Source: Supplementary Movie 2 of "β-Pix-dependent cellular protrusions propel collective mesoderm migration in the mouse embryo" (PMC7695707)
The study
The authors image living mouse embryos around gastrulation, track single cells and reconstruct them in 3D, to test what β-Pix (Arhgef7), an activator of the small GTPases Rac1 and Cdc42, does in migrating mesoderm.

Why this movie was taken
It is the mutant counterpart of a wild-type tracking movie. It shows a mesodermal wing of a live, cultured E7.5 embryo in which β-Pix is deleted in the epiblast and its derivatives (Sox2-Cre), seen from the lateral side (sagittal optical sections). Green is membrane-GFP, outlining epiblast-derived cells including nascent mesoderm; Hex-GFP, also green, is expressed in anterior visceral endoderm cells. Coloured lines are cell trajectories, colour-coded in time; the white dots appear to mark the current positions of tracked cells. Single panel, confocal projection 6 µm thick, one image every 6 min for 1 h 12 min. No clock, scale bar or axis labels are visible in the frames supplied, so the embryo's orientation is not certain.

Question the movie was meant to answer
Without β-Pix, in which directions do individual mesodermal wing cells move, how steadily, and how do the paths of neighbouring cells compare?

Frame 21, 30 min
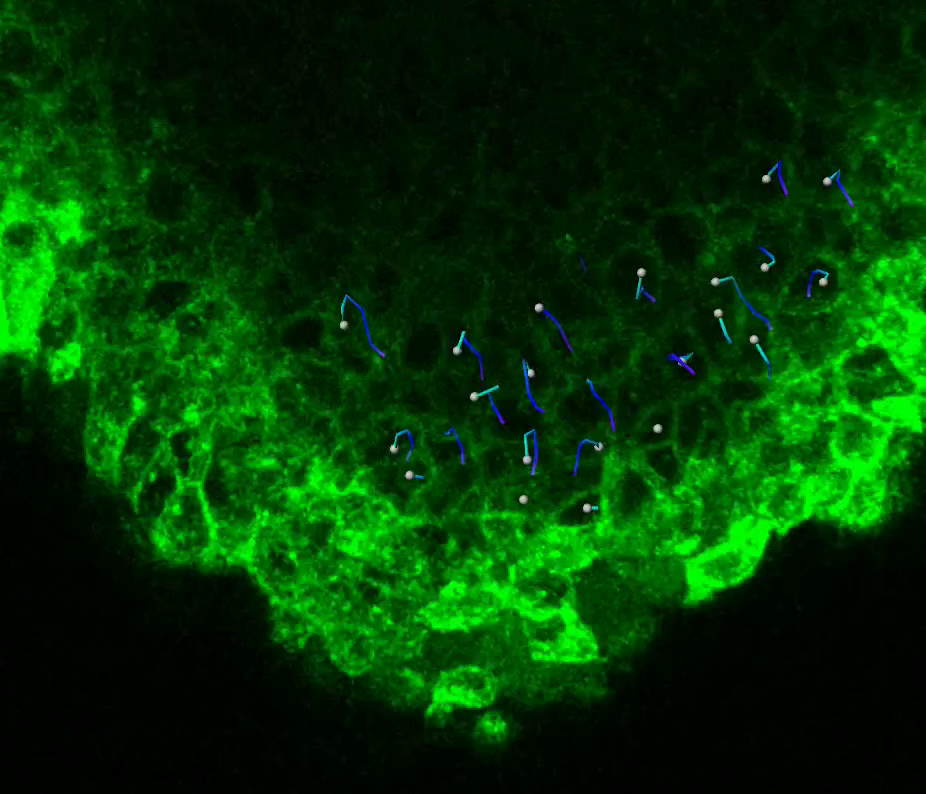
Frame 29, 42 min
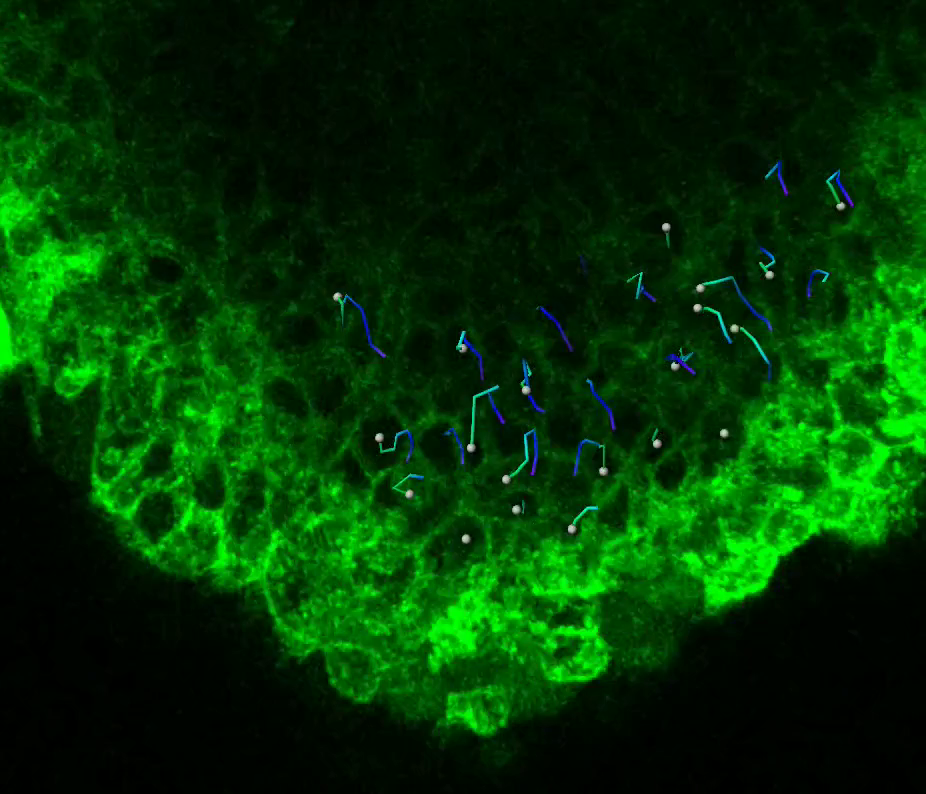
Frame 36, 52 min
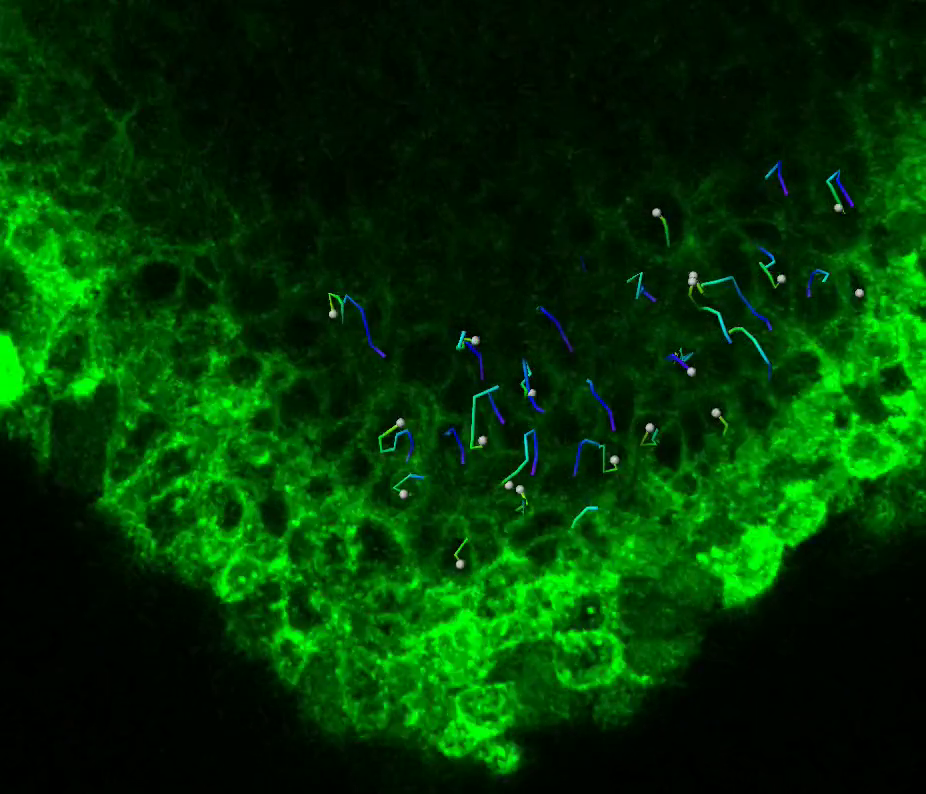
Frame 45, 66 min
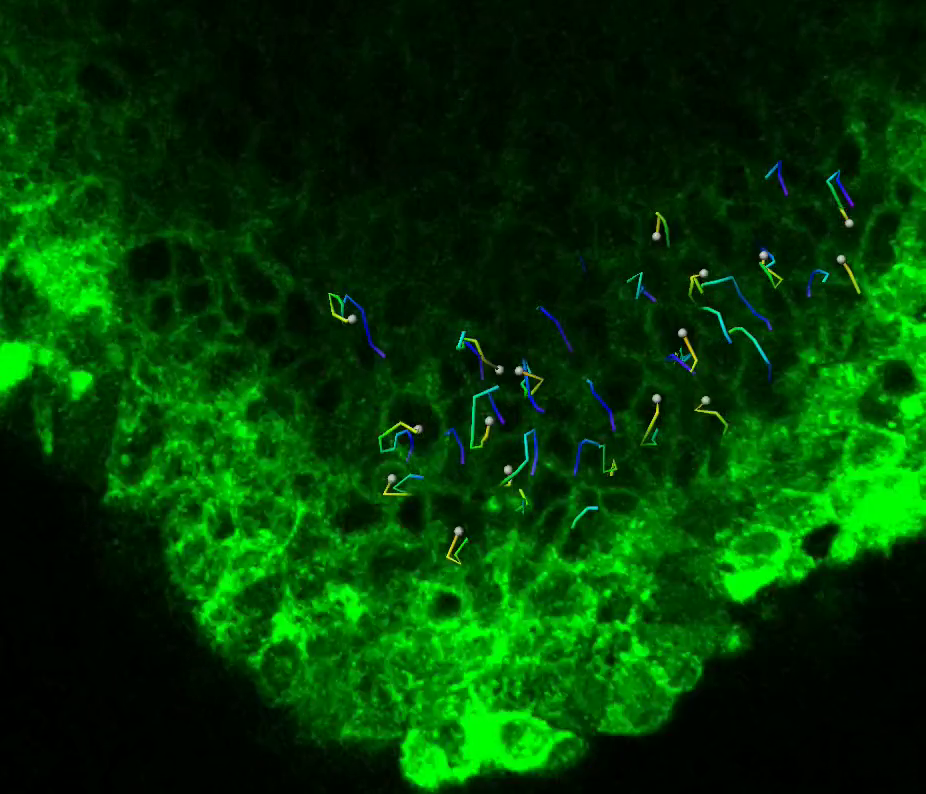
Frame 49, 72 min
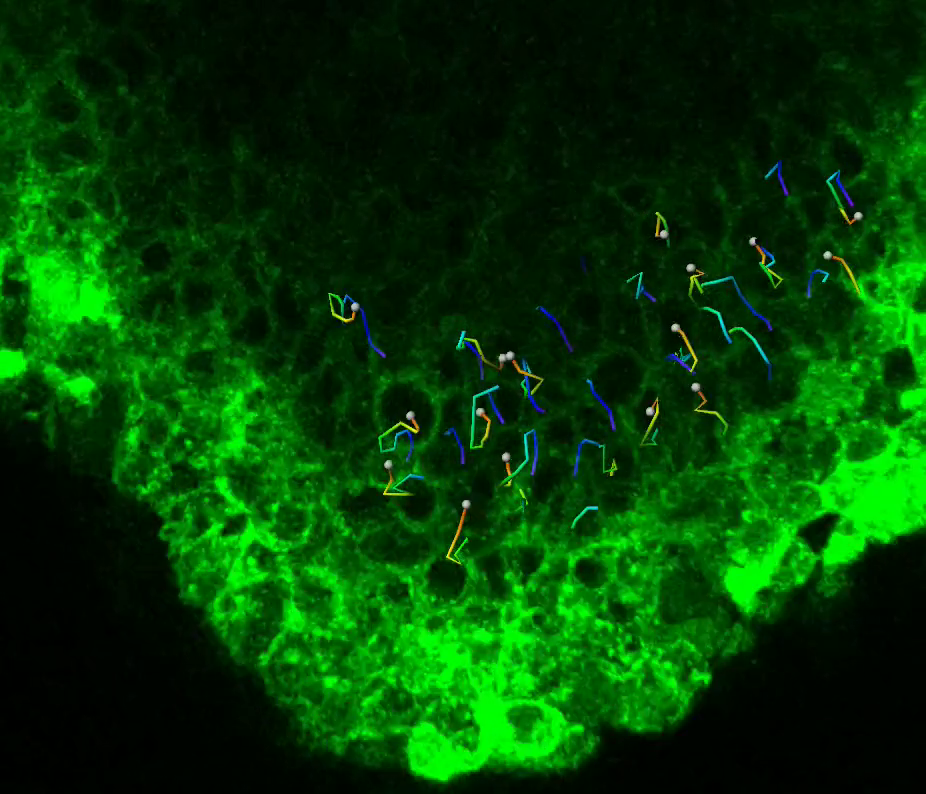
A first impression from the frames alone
Mutant neighbours repeatedly converge until their markers almost coincide, as if contact no longer deflects them. Seen: two upper cells have nearly overlapping markers from about 48 to 58 min. A near-margin cell running marginward comes almost onto another tracked cell at 52-58 min. Two mid-group cells approach from different directions and almost meet at 66-72 min. In the first two cases one of the two tracks stops soon afterwards. The notes treat these as separate events and do not consider the recurrence. Established: migrating mesenchymal cells often turn away after contact, and β-Pix acts in Rac/Cdc42/PAK signalling at adhesions and protrusions. Inference: the mutant cells may have weak contact repulsion, so they slide over one another or stick. Projection overlap within the 6 µm slab, or two tracks falling on one cell, are simpler alternatives.

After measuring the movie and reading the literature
Converging markers do not show lost cell repulsion
Three pairs of tracking dots nearly coincide in this mutant mouse embryo movie, but the number fits chance, at least one pair looks like two dots in one cell outline, and normal mouse mesoderm cells do not repel each other on contact anyway, so lost repulsion is not shown.

The claim is that mesoderm cells lacking beta-Pix run onto each other because contact no longer turns them away. The decisive tests, depth, touching and heading after contact, need the original stack and could not be run, so the cause is untested in all three pairs.

The convergence is real: three meetings among 31 tracks and 209 steps in one mutant embryo, closest 6.4, 11.8 and 7.5 px against a usual spacing of 56 px. Only 13 separate images exist, so each rests on one to three samples.

The dots mark cell interiors. Two dots a tenth to a fifth of the usual spacing apart are hardly two cell bodies side by side; they are more likely cells at different depths or two tracks on one cell. In one of three pairs, at frame 45, both dots lie in one dark hollow with no border between them. Against this, the same pair at frame 49 and the other two pairs show unremarkable signal between the dots. A shared cell is therefore suggested once and shown for none.

The number is what chance would give: three pairs, with 1.6 to 5.2 expected depending on the cutoff. In the wild type one pair comes to 9.4 px and another to 15 px. The two movies are not equal, however: at the tightest cutoff the mutant has three pairs in 209 steps and the wild type one in 476, and the mutant pairs come closer relative to their spacing. With one embryo each this is weak, and disordered paths would explain it.

A marker vanishing after a meeting means little. In the wild type one of two close markers is missing in one image and two are seen again in the next, and about half of all tracks end early in both movies. I withdraw my earlier remark that the near-margin cell turns back: its later steps resemble the shared motion of the field.

The premise is also doubtful. In normal mouse mesoderm 16 of 24 colliding pairs stayed attached for 2.5 h, and the authors report no contact inhibition (PMC6450669); chick mesoderm agrees (PMC12578438). In tension with this, the source describes wild-type explant cells as moving without overlap and mutant ones as colliding. That is the nearest known result, and it already covers collisions and crossing tracks in the mutant, though in culture.

Verdict: the markers converge at a chance-like rate, probably by projection overlap or double tracking. Lost repulsion is not supported. What is left as new is a possible excess of very close passes in one mutant embryo, which depth-resolved tracking in several embryos would have to test.

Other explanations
A. Loss of contact repulsion: about 0.07. For: more very close meetings than wild type, 3 in 209 steps against 1 in 476 (about p = 0.09 by hand arithmetic, one embryo each); the source says wild-type explant cells do not overlap and mutant cells collide. Against: chance-level count, and normal mouse mesoderm lacks contact inhibition of locomotion. Heading change after contact was not tested. 
B. Real meetings of cells from disordered paths in a tightly packed layer, no change in contact response: about 0.33. For: step polarisation 0.06-0.83 in mutant, 0.67-0.93 in wild type; wild-type meetings fall below its null (3 versus 6.2 at 0.40; 4 versus 9.9 at 0.50). Against: at 0.50 the mutant also lies below its null mean (3 versus 5.2), and packing is not measured here. 
C. Shared drift: mean steps up to about (-5.5,-14) px. Shared drift cannot by itself bring markers together; rejected as the cause.

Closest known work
PMC7695707 (source, opened in passages): collisions, crossing tracks and neighbour exchange in beta-Pix mutant explants; differs in being in culture. PMC6450669 (opened in passages): collisions in live mouse embryos with normal mesoderm; 16 of 24 pairs stayed attached for 2.5 h, 3 of 24 about 1 h, 5 of 24 separated instantly, no contact inhibition; no beta-Pix mutant. PMC12578438 (opened in passages): chick mesoderm stays in contact after collision, stated consistent with mouse. PMC5988567 (abstract only): neural crest, where contact inhibition is established. PMC3704669 (abstract only): mouse gastrulation tracking. Left as new: only the unproven difference in close passing within the embryo.

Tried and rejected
Wild-type dot count with the wrong dot size split every dot; redone. Frame-45 hit (456,533) is dot plus trail; wild-type hit near (395,332) is one dot beside a pale trail end. The two wild-type pairs below 0.30 in a check look like one meeting relinked after a marker was hidden, so I count one. Withdrawn: the near-margin survivor turning back. Its later steps, about (-2,-6) and (-3,-13) px, resemble the field's shared (2.3,-8.7) and (-3.7,-9.5), and its turn began before the closest approach, so it says nothing about contact. Border test below 15 px is unreliable because dots cover the gap. The two versions of the border test disagree for the upper pair (0.77; 1.01 and 1.22), so I draw nothing from it.

